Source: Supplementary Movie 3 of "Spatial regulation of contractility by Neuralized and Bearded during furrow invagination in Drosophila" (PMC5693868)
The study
The authors film living early Drosophila embryos at gastrulation, when ventral (mesoderm) cells normally constrict their apical surfaces and fold inward as a furrow. They test what the E3 ubiquitin ligase Neuralized (Neur) and its inhibitors, the Bearded proteins, do in this process.

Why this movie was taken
It shows one embryo depleted of Neur (label: neur degrad). Its mother lacked normal Neur, carried GFP-tagged Neur instead, and expressed in the germline an anti-GFP nanobody fused to part of a ubiquitin ligase, which targets GFP-Neur for degradation. White/grey is Gap43-Cherry, a membrane marker outlining cells. Red lines are computer-drawn outlines of segmented, tracked cells; blue fill marks tracked central mesoderm cells. Red and blue are overlays, not fluorescence. Single panel, spinning-disk confocal. The printed clock is in minutes, from -14' to 31', about 1 min per frame; 0 is the onset of apical constriction, judged by eye. No scale is stated; orientation of the head is not stated for this movie.

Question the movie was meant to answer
How do the ventral cells change in surface area and position over time when Neur is depleted, and is their behaviour uniform across the tissue?

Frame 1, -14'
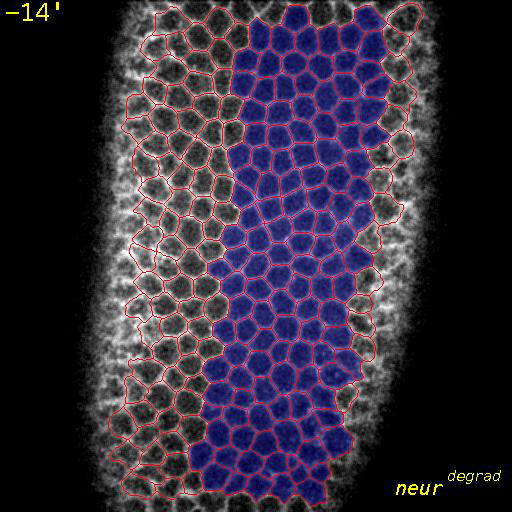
This is the ventral epithelium of a Drosophila embryo before gastrulation, a single-layered sheet in which Gap43-Cherry outlines each cell. In normal embryos, Twist and Snail specify the ventral cells as mesoderm. Fog and T48 signalling then activates Rho and recruits myosin II to the apical cortex. Myosin pulses, coupled to adherens junctions, shrink the apical surfaces, and because neighbours are mechanically linked, the band folds inward. Neur is best known for promoting Delta endocytosis. Bearded proteins inhibit it, but Snail represses their genes in the mesoderm, so Neur should be active mainly there. With GFP-Neur targeted for degradation, the movie asks whether these cells still constrict strongly, together and evenly enough to internalise.

Fourteen minutes before constriction, the tissue shows no sign of folding. The tracked central mesoderm, about five to seven cells across, forms a continuous band of polygonal cells whose surfaces look much like those of their lateral neighbours, with only scattered variation in size. The sheet is probably finishing cellularization, though this surface view cannot show how far the membranes have grown inward. Neur depletion has therefore not visibly disrupted epithelial packing, which gives a fairly uniform baseline; the mesodermal identity of the band comes from the tracking, not from any difference in shape yet.

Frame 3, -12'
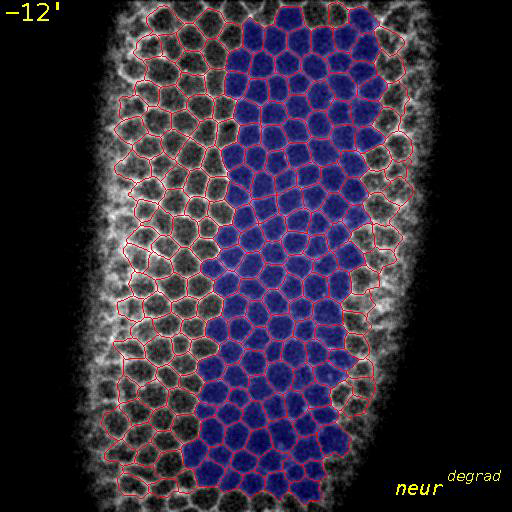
The mesoderm is still waiting: its cells are neither constricting nor exchanging neighbours. The same cells can be followed across these two minutes with essentially the same shapes and contacts, and the central band keeps its width of about five to seven cells. Central and lateral cells move together by a fraction of a cell diameter toward the same flank. Local contraction would instead draw cells from both sides toward the midline, so this is probably a slight drift or roll of the whole embryo.

This quiet state suggests that myosin is not yet producing sustained, net apical shortening, although the membrane marker cannot show myosin or weak pulses directly. The larger and smaller cells mostly keep their relative sizes, so the scatter seen earlier is a stable feature of packing, not the start of uneven constriction. Nothing here yet separates Neur-depleted tissue from what is expected of a normal embryo before gastrulation.

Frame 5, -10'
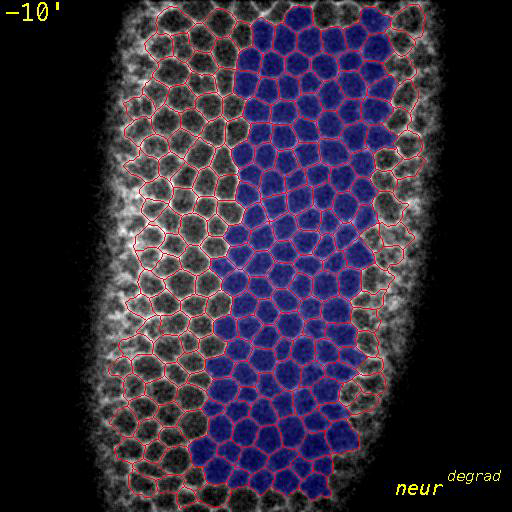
The mesoderm remains in its pre-constriction state, and two more minutes bring no sign of net apical shortening. The cells keep nearly the same apical areas and polygonal shapes, and the contacts I can follow between neighbours persist. The central band stays five to seven cells wide, with no row narrowing toward the midline and no stretching of the lateral cells beside it.

The embryo now shifts back the other way: mesoderm, flanking cells and the embryo's outline move together by nearly half a cell diameter toward the opposite flank. A reversal shared by all of them is a sway of the whole embryo, and argues against a pull generated within the ventral tissue. Cells gained or lost at the tracked margins reflect where segmentation succeeds on the curved flank, not cell rearrangement.

Adhesion and packing therefore still look intact with Neur depleted. Any need for Neur in contractility would probably show only once sustained actomyosin force builds.

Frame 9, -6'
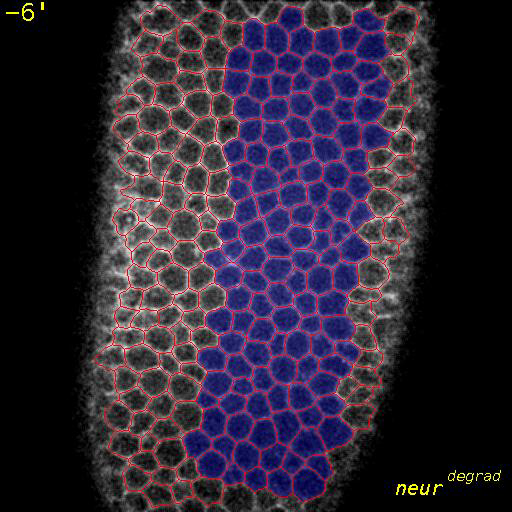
The mesoderm is still at rest six minutes before constriction, with its cells holding their apical areas and contacts instead of starting to shorten. Over four more minutes the band stays as wide as before, to within a few percent, and neither the midline nor the marginal rows narrow consistently. A few of the smallest central cells may be slightly smaller, but the differences are too close to outline error to count as early constriction.

Contacts are stable too: where four mesodermal cells almost meet at a point near one margin, the arrangement persists without resolving into a neighbour exchange. Junctional tensions are therefore probably still near balance, although weak myosin pulses could cancel out at this sampling.

The whole field sways back by about a quarter of a cell diameter, reversing the previous shift, with no convergence on the midline. Neur-depleted cells thus approach the onset with an intact, moderately uneven packing, against which any later inequality can be judged.

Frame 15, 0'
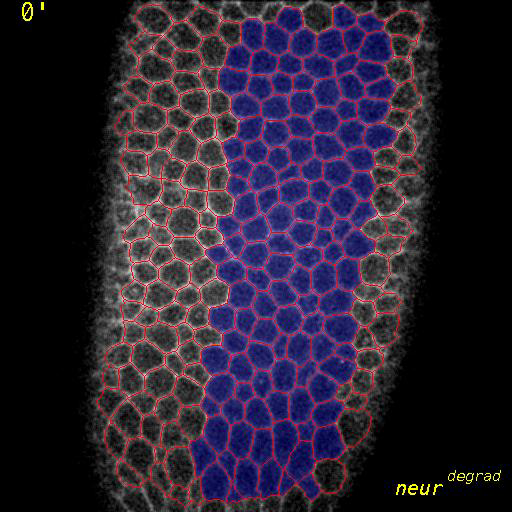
At the onset the mesoderm shows at most a faint start of constriction. A few scattered cells near the midline look slightly smaller, with flecks of membrane signal over their apices, perhaps apical membrane beginning to crumple under early myosin pulses. The band as a whole keeps its width over most of its length, and no furrow has formed, so any contractility is still sparse rather than collective.

The clearer change is at one end of the tissue. Over the last three or so minutes, mesodermal and flanking cells there stretch along the embryo's long axis and shift by about half a cell toward that pole, while cells farther away barely move. The end third of the band lengthens by about 15% and its apices gain area, so these cells are being pulled rather than constricting. The pull probably comes from beyond the tracked cells. In other work, posterior midgut invagination stretches ventral cells in a gradient that rises toward the posterior pole (PMC4636290); mesoderm constricting out of view or cephalic furrow formation could also pull, and without known polarity these cannot be told apart. Neighbouring cells remain joined as they stretch, so Neur-depleted tissue still transmits force.

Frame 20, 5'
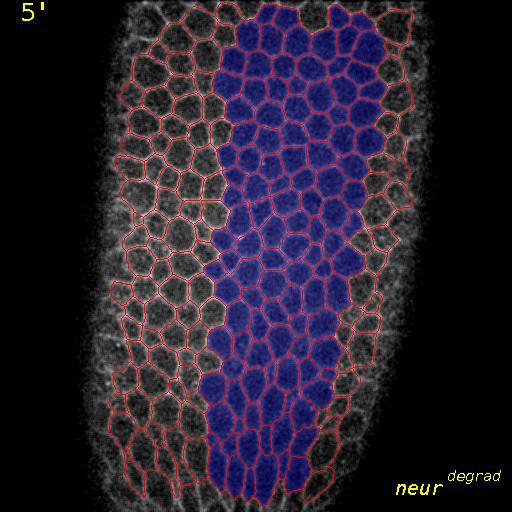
Five minutes after onset, constriction in the Neur-depleted mesoderm is still weak and uneven. Over most of the band's length the apical areas have hardly changed, the width is within a few percent of its starting value, and no furrow has appeared. In the wild-type embryo of the same study (its Movie 1), the tracked mesoderm has already lost about half of its apical surface by this time.

The pole-directed stretch that began at one end now reaches the middle of the band, which lengthens by nearly a tenth. Cells near the pole travel about one cell length toward it, those in the middle roughly half as far, and those at the opposite end hardly advance. The mesoderm near the pole also narrows by roughly a fifth, and its apical area falls by about a tenth; passive thinning and the embryo's taper could explain much of this, because flanking cells elongate too. Some already small cells there are now slivers beside large, stretched neighbours. Probably either these cells constrict more, or they yield more to the shared load; membrane signal alone cannot distinguish the two.

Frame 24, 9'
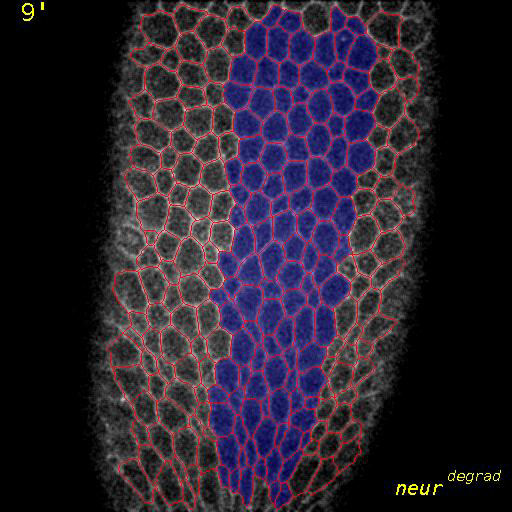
The mesoderm is now narrowing as a tissue, but still not folding. Both margins move toward the midline, one more than the other, and lateral cells follow, so this is convergence, not drift. The band loses roughly a tenth of its width over most of its length, and nearer the stretched pole roughly a fifth.

Narrowing is not the same as constricting. Away from that pole the band also lengthens by nearly a tenth along the embryo axis, so its total apical surface falls little: cells change mainly in shape, becoming longer along the axis. Nearer the pole, cells shift together without extra lengthening, so about a quarter of the surface there is lost, although curvature may exaggerate this.

Weak mesodermal contractility combined with the axial pull could explain the pattern. Large cells stay open beside shrinking small ones. In the study's wild-type embryo (Movie 1), nearly all of the tracked mesoderm has already sunk into a furrow by 9'. Neighbours I can follow remain attached, so adhesion appears preserved while contraction looks weak and uneven.

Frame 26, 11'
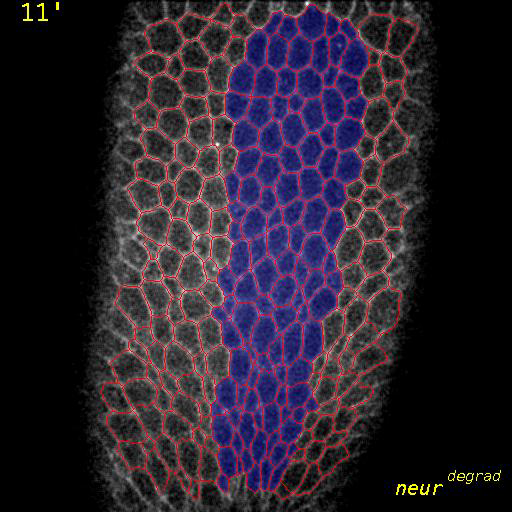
The Neur-depleted mesoderm keeps converging, and somewhat faster. In two minutes the band loses roughly 7–10% of its width over most of its length, and slightly more toward the stretched pole. One margin does nearly all the moving, with its lateral neighbours following, while the opposite margin barely shifts. A slight roll may add to this asymmetry, but cannot by itself explain the narrowing.

Away from the pole the band lengthens only by a few percent, so its apical area is probably now falling slightly, not merely changing shape. Large and small apices remain side by side, with no midline groove. Contractility thus appears to build without becoming strong or uniform enough to fold the sheet.

The whole sheet still slides poleward, but cells closest to the pole now advance less than those behind them and look shorter along the axis. Their stretch has therefore begun to reverse, through crowding, contraction or foreshortening on the curved end. Neighbours remain attached, so coupling persists despite uneven shrinkage.

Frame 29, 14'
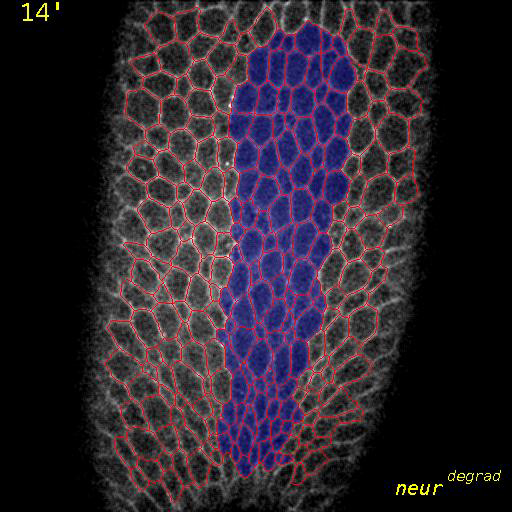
The Neur-depleted mesoderm now loses apical surface as well as narrowing, but still not strongly enough to fold. Followed row by row, the band loses another 12–16% of its width in three minutes, about the pace of the previous interval, and slightly more near the stretched pole. Away from that pole its length changes by only 0–4%, so net apical area falls by roughly a tenth.

Lateral cells on both flanks move toward the midline, and further rows come into view on each side. This is genuine convergence, though still asymmetric, so roll can explain only the imbalance. The mesoderm is probably drawing in its more compliant neighbours through intact junctions.

Near the pole, cells also shorten along the axis and lose about a third of their apical area, though curvature exaggerates this. Small apices shrink further while large ones stay open, and no groove has formed. In the study's wild-type embryo (Movie 1), the mesoderm is already inside by this time and the lateral cells have met over most of the midline.

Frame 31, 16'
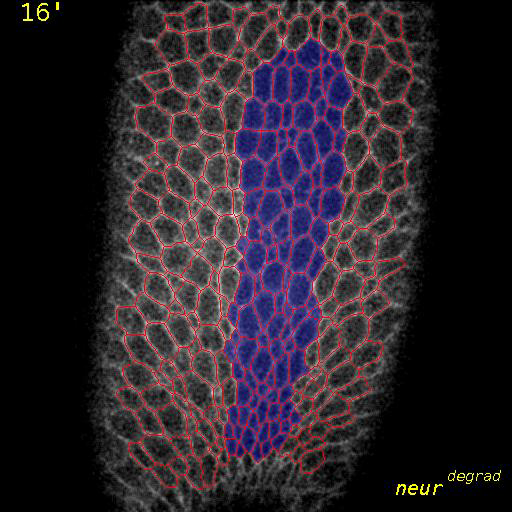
The Neur-depleted mesoderm is now losing apical surface more clearly, because it keeps narrowing without lengthening. In two minutes the band narrows by another 10–12% over most of its length, a little faster than before, and its middle begins to shorten slightly along the axis. Toward the pole end, cells hardly advance while those behind still push on, so that region shortens by nearly a tenth and narrows less. Crowding there probably adds to constriction, and curvature exaggerates the loss.

Both margins now move inward relative to the band's centre, so roll is a minor contributor. Slender cells just outside the tracked band on one flank also narrow and stay elongated along the axis. They are probably mesodermal too, because the tracked band covers only the central mesoderm.

Shrinkage remains unequal: slivers sit between apices that stay broad. Neighbours remain connected, yet no midline groove appears within the band, so contractility still seems too weak or uneven to fold it. Just beyond the pole end, though, many very small apices now crowd the midline, so constriction there is probably ahead of the band.

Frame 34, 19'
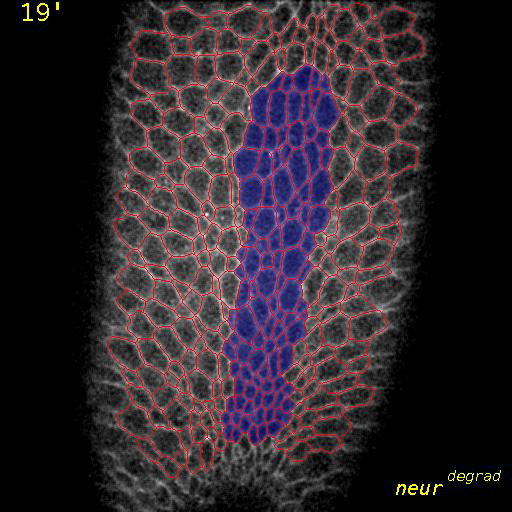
The Neur-depleted mesoderm now contracts along the embryo axis as well as across it, and its apical area falls by roughly a fifth in three minutes, about the pace of the last two minutes. The band narrows by about 10–15% and shortens by about 10%. Cells near the formerly stretched pole move back, those at the far end still advance and the middle shifts little, so the earlier poleward slide has become convergence from both ends. Constriction, easing axial pull and compression from outside could all contribute; curvature exaggerates the loss near the pole.

A few medium-sized apices have joined the shrinkage, narrowing visibly between broad neighbours that change little. Contractility is thus probably recruiting more cells while remaining uneven, and open apices may absorb force that would otherwise bend the sheet. Just beyond the pole end, the midline cells form a fan of tiny apices, and several lateral cells nearby are elongated toward it, consistent with being pulled through intact junctions. Even so, no midline furrow appears in the band.

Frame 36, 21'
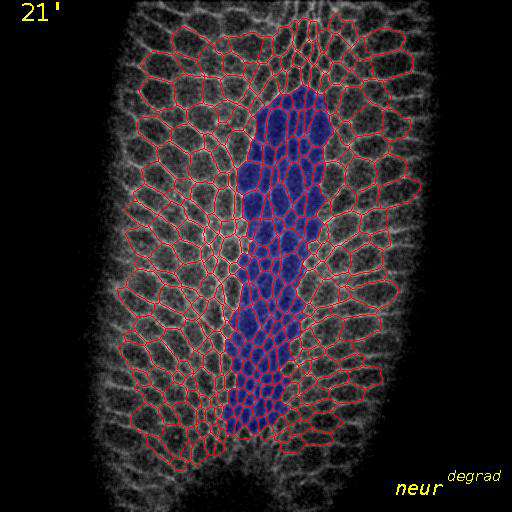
The Neur-depleted mesoderm is contracting faster, in both directions, yet still unevenly. In two minutes the band narrows by about 5–15%, most in its middle and far portions, and shortens by about 8%, so its apical area falls by nearly a fifth, a loss that took three minutes before. Most of the shortening comes from the far end, which advances by about a cell length, while the formerly stretched end retreats less.

Near the far end, two adjacent apices of similar size diverge: one collapses to a sliver while its neighbour stays broad, perhaps slightly wider. Contraction in one cell may thus be partly spent holding its neighbour open. Lateral cells follow inward, several elongated toward the midline, consistent with continuing traction through intact junctions.

The tracked band shows no furrow, but the fan of tiny apices just beyond the formerly stretched end now drops from focus between flanks that remain visible. In the study's wild-type embryo (Movie 1), the same kind of dark midline gap is the open ventral furrow, appearing at one end at about 6'. Local infolding is therefore the likelier reading here, although one focal plane does not measure depth.

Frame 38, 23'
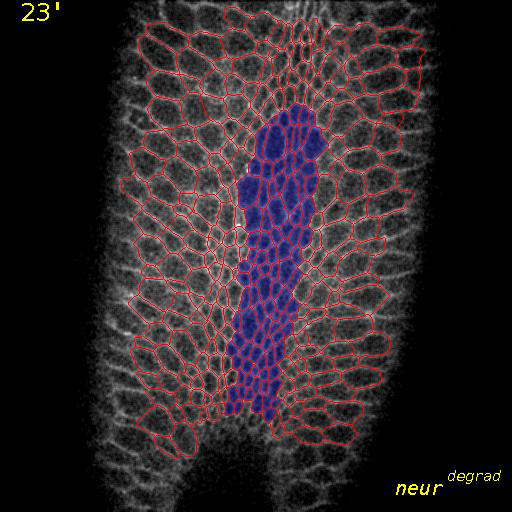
The Neur-depleted mesoderm keeps contracting in both directions at about the previous pace, and some of the broader apices are now giving way. In two minutes the band narrows by about 10–12% and shortens by nearly a tenth, so its apical area again falls by roughly a fifth. Both ends draw toward the middle, which itself shifts slightly along with the advancing far end.

Between the middle and far end, several medium-to-large neighbours shrink together, and some larger midline cells narrow. Contractility is therefore probably spreading, or building past the resistance of cells that had stayed open. Yet a large apex near the far end and another at the margin hardly change.

At the formerly stretched end, the dark midline gap lengthens toward the retreating band by about the length of one initial cell, and a few cells there drop out of tracking. This fits infolding that starts where apices constricted earliest and spreads inward from that end. Elsewhere the sheet contracts without a visible furrow.

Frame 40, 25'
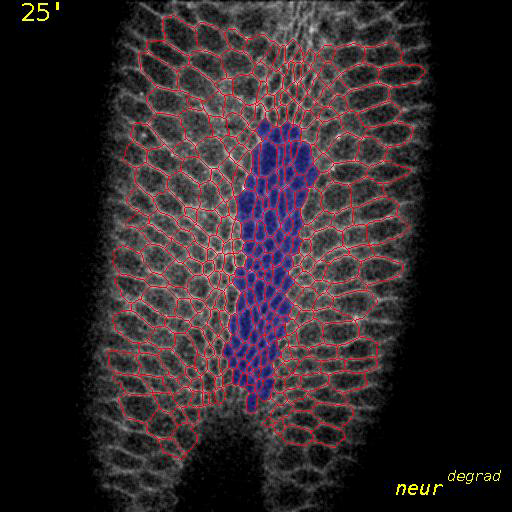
The Neur-depleted mesoderm keeps shrinking at about the same pace, and the holdouts now yield partly. Band width falls by up to roughly 15% toward the far end and less in the middle, while length falls by nearly a tenth, so apical area drops by about a sixth. The far end supplies most of the shortening, advancing toward a nearly stationary opposite half.

The large marginal apices near the far end, one of which had barely changed before, narrow across the embryo but keep most of their length. The largest midline apex narrows only slightly beside neighbours that remain slivers. Such directional narrowing suggests sideways squeezing, by neighbours or their own myosin, rather than even apical contraction.

One flank moves inward while the other hardly shifts, so convergence is lopsided again. Beyond the far end, midline cells are now thin streaks along the axis, drawn out by the advancing band, narrowed by their own constriction, or both. At the other end the dark gap continues to lengthen between its flanks, as expected of local infolding. The band itself still lies in the surface plane, long after wild-type mesoderm (Movie 1) has gone inside.

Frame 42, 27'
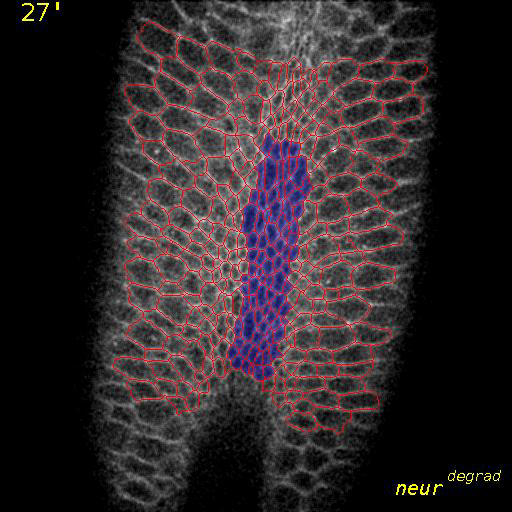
The Neur-depleted mesoderm keeps contracting at about the same pace, and its largest resistant apices are now shrinking substantially. Over the part that can be followed throughout, the band narrows by about 9–14% and shortens by roughly 8%, so its apical area falls by perhaps 15–20%. Near the far end, the largest midline apex narrows and then also shortens, losing perhaps a third of its area; broad apices at both margins mainly narrow. This late yielding suggests contractility is rising in these cells themselves, though squeezing by neighbours could contribute.

Lateral cells advance along the axis with the far end, so the axial movement extends beyond the band. The opposite flank to before now shows more inward movement, so the alternation is largely embryo sway and the underlying convergence is two-sided.

At the opposite end, the dark midline gap spreads to the band's edge, its flanks draw closer and several mesoderm cells drop from tracking. Infolding progressing from that end fits this well; the lost cells still cannot be counted as constricted. Elsewhere no groove appears.

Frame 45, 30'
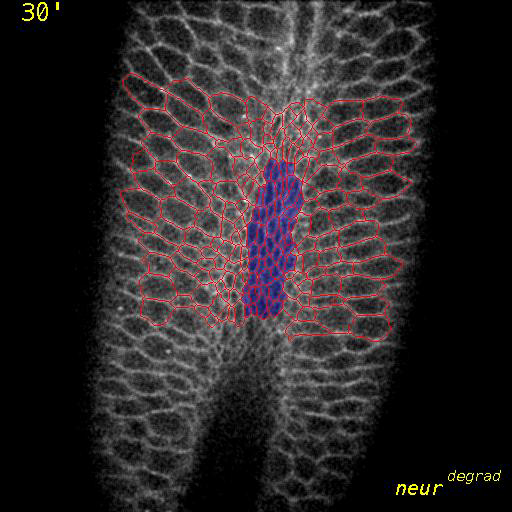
The Neur-depleted mesoderm keeps contracting, somewhat more slowly than before, while both ends of the tissue now show signs of late, local infolding. In the part that can still be followed, the band narrows by about 10–20%, most toward the far end, and shortens by about a tenth, losing roughly a fifth of its apical area over three minutes instead of two. Broad marginal apices there narrow further but stay elongated along the axis.

At the formerly stretched end, the dark midline gap advances a few small-cell widths into the band. Cells at its rim taper into it, and nearby lateral cells lie stretched toward it, as they do beside the open wild-type furrow in Movie 1. The lost tracks there still cannot be counted as constricted.

Beyond the far end, a narrow dark lane opens between paired membrane lines, replacing the thin streaks. The wild-type furrow looks much like this as its lips close, so this is probably a shallow cleft, though highly stretched cells could look similar. Between the ends, small and larger apices remain at the surface, so contraction without Neur is not bending the tissue in step.

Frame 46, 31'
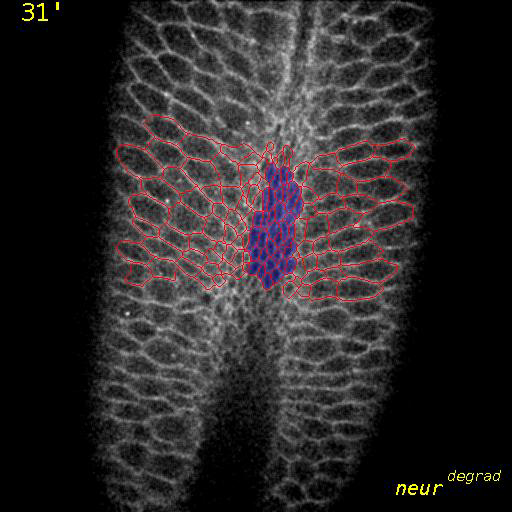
The Neur-depleted mesoderm is still contracting slowly as the movie ends, with most of the trackable band still at the surface. In one minute its far end advances by a fraction of a cell length while the opposite half moves less. The band therefore shortens by about 4%, and it narrows by a few percent.

Its much larger apparent loss of length is not constriction or infolding: outlines of lateral cells stop at both ends too, and small apices remain visible just beyond the last tracked mesoderm cells. The dark midline gap advances at most by a fraction of a cell, while the narrow cleft-like lane beyond the far end persists, supporting a real but local fold there.

Across the movie, these cells constricted late and unevenly, converging without folding in step, whereas the study's wild-type mesoderm (Movie 1) was inside by about 10'. Neur probably helps mesodermal actomyosin contract strongly and evenly enough to bend the sheet, but one embryo without a myosin marker cannot establish how.

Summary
Normally, mesodermal actomyosin shrinks cell apices, and adherens junctions combine these forces to fold the ventral sheet. In this Neur-depleted embryo, mesoderm cells kept stable areas and contacts from -14' to -6', with only faint, scattered shrinkage at 0'. From about -3', cells near one pole were stretched along the embryo axis; by 5' the stretch reached the middle of the band, and most apices had changed little.

By 9' the band was converging, narrowing partly by lengthening, with real surface loss only near the stretched pole. Net apical loss was clear by 14', when the band had about two-thirds of its starting width. By 19' it was contracting along the axis as well as across it, reaching about half its width at 21', 40% at 23' and about a quarter in the part still tracked at 31'. Lateral cells followed, many elongating toward the midline, so junctions probably still transmitted force. Tiny apices crowded the midline beyond one end from about 16' and sank from focus at 20–21'; by 30' a cleft-like lane lay beyond the other. Both probably mark late, local infolding. The tracked middle stayed at the surface.

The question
Mesoderm surfaces shrink late and move toward the midline, then also along the axis from both ends; 0', 14' and 23' show this progression. Half of the tracked mesoderm surface is gone by about 16', against about 5' in the wild-type embryo of Movie 1, whose mesoderm is inside by about 10'. Behaviour is clearly not uniform: at 14' slivers adjoin broad apices, at 23' a few large cells persist among small ones, and by 31' the tracked centre remains at the surface while the tissue's ends appear to fold. Uncoordinated constriction is also known when Fog signalling is impaired (PMC7054018).

Movie 1 also shows two embryos with Neur inhibited by Bearded proteins, which lose half of their tracked surface only at about 15–19'. That makes loss of Neur activity the likely cause of the delay, but with single embryos and no myosin or Neur readout here, the mechanism stays open. Curvature and lost tracks limit area measurements near the ends.

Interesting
Small cells shrink first, whereas large neighbours yield late: between 0' and 16' the initially smallest third of the cells that could be followed fell to about half their area, and the largest third only to about 85%. Initial apical size may bias a contest between neighbours when contractility is weak. I am moderately sure of the pattern, less of the cause. Correlating starting area with later constriction and myosin levels, in control and depleted embryos, would test it.

The band shortens along the axis nearly as much as it narrows: from 14' to 31' it loses over half its width and nearly half its length. In the wild-type embryo the band loses about 70% of its width but only about 20% of its length from 0' to 8', as expected if axial tension resists shortening (PMC5440693, PMC7054018). Here that resistance may be lower, the earlier axial stretch may be recoiling, or the ends may be pushed inward. The shortening is clear; its cause is uncertain. Laser cuts across and along the band, with myosin imaging, could separate these.

Infolding probably begins at the ends before the tracked middle. The wild-type furrow also opens first at one end, so this order is not peculiar to Neur loss; what differs is that the fold hardly spreads through the middle by 31'. Deep light-sheet imaging would confirm the folds, and longer filming would show whether the middle eventually internalises.

